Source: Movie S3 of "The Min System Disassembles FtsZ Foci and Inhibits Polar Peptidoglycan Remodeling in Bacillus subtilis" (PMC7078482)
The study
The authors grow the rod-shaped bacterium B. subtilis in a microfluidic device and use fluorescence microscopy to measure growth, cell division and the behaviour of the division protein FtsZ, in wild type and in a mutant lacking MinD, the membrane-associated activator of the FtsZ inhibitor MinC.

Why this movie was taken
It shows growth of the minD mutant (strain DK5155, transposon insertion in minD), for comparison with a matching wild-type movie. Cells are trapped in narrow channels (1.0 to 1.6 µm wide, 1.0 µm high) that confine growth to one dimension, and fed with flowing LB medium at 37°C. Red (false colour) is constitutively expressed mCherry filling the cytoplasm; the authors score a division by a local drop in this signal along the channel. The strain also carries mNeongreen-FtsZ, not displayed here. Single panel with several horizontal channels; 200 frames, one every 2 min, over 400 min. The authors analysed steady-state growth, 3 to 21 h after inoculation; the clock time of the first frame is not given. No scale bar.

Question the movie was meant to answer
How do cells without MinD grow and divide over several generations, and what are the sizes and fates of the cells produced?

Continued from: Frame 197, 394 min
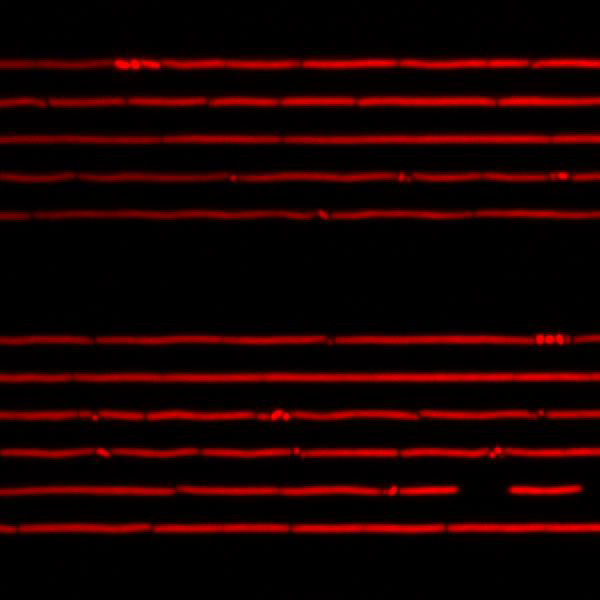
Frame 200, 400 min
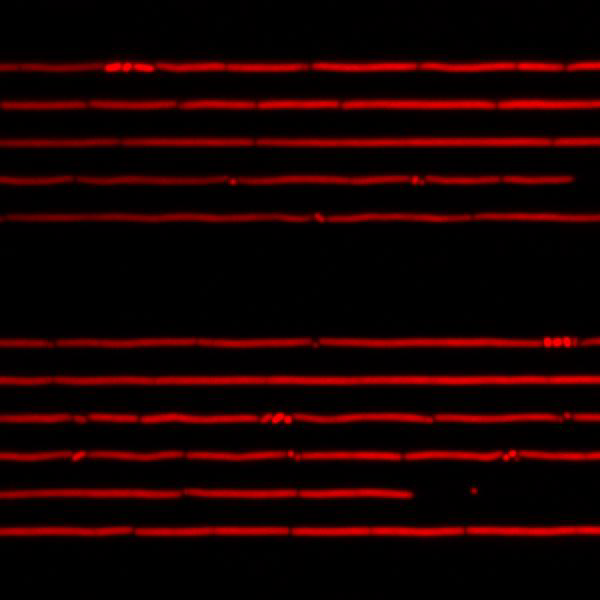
The *minD* rods end the movie mostly still growing, dividing and shedding minicells. In the second-to-last file, both outermost rods are gone by 396 min, within one frame interval. The larger minicell they leave behind sits free for one frame, then disappears. A smaller body stays on the new end rod's pole until 398 min, then floats free at 400 min, so minicells from one junction can separate from their neighbours at different times. The fourth file loses its outer rod and then its terminal minicells by 398 min, exposing a clean rod pole that keeps advancing.

Well-bounded rods in most files lengthen about 1.1-fold in 6 min, up to 1.14-fold in the last file, giving doubling times of roughly 32–45 min. The outer rods just above the empty channels are the exception and barely lengthen. The triplet just below the empty channels stays unchanged in size.

Over 400 min, cells without MinD kept elongating and dividing medially, though medial breaks were sometimes late or hidden, a few rods slowed markedly and one probably lysed. Polar septa repeatedly diverted cytoplasm into minicells that showed no sustained growth, most likely because they lack chromosomes, and that growing rods and flow eventually removed.

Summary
In *B. subtilis*, FtsZ rings direct septation, and MinD-activated MinC normally keeps the division machinery from firing again at new poles. Without MinD, the rods kept elongating, with median doubling times rising from about 35 min in the first hour to about 45 min after 290 min, and cut at two kinds of site. Medial divisions maintained the lineages, for example between 8 and 12 min and at 109 min. Polar septa appeared as thin slices beside old junctions and rounded into minicells (28–56, 105–121 and 217–247 min), sometimes from both flanking rods, building rows of three or more. Medial breaks were sometimes late: the long stretch above the empty channels grew about 1.8-fold without a visible break by 155 min, then broke at about 189 and 203 min. Minicells showed no sustained growth; one triplet kept its size for about 100 min. Growing rods pushed minicells outward, and flow probably removed many, often with attached rods (72, 163, 370–378 and 396–400 min). One rod shrank, brightened and vanished in place by 277 min, probably by lysis.

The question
Largely answered. Cells without MinD grow and divide both medially and at poles throughout (0, 72, 171, 259 and 400 min). Their products are rods, mostly viable, and minicells about as long as they are wide, which persist without growing until expelled. Some off-centre products grow normally: one lengthened about 1.5-fold by 247 min. In the matching wild-type movie, measured the same way, minicells are almost absent (under one small compartment per frame, against about 8 to 21 here), junctions lie about half as far apart, and rods double in about 30 to 36 min. One movie of each strain cannot separate a growth effect of the mutation from differences between devices or channels. Apparent filaments (171, 400 min) are upper limits because mCherry breaks can miss closed septa between tightly joined sisters. The movie cannot show whether minicells lack DNA.

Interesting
1. Medial breaks lag behind medial FtsZ (121–209 min). A companion recording of this field with labelled FtsZ shows rings standing inside the unbroken stretch for at least 35 min before its breaks, while poles keep rings too. Competition between poles and mid-cell for FtsZ could slow constriction, or septa may already be closed and hidden. Confidence is low for either. A membrane dye with the FtsZ channel could time septum closure at both sites.

2. Short rod-shaped products have different fates: one grew about 1.5-fold by 247 min, like its neighbours, while another grew about 1.4-fold by 333 min, mostly early, as its neighbours doubled. Chromosome content may decide this, though few were followed. A nucleoid marker with lineage tracking would test it.

3. A few rods slow markedly. Those beyond the junction in the file just above the empty channels pass a 100 min doubling time after about 310 min without a clear medial break, and in the companion recording their FtsZ signal is only about a third of that in most other files. Such slow rods are nearly absent from the wild-type movie. Slow growth does not always concentrate mCherry: the slow end rod at 259 min brightened about 1.3-fold from 190 min, but these rods dimmed, and brightness and growth are uncorrelated across rods. Minicells do outshine their neighbours, but many are saturated in the display. Loss of MinD, local nutrient supply or cell damage could each cause the slowing; a growth map over many channels, with a viability dye, would separate them.

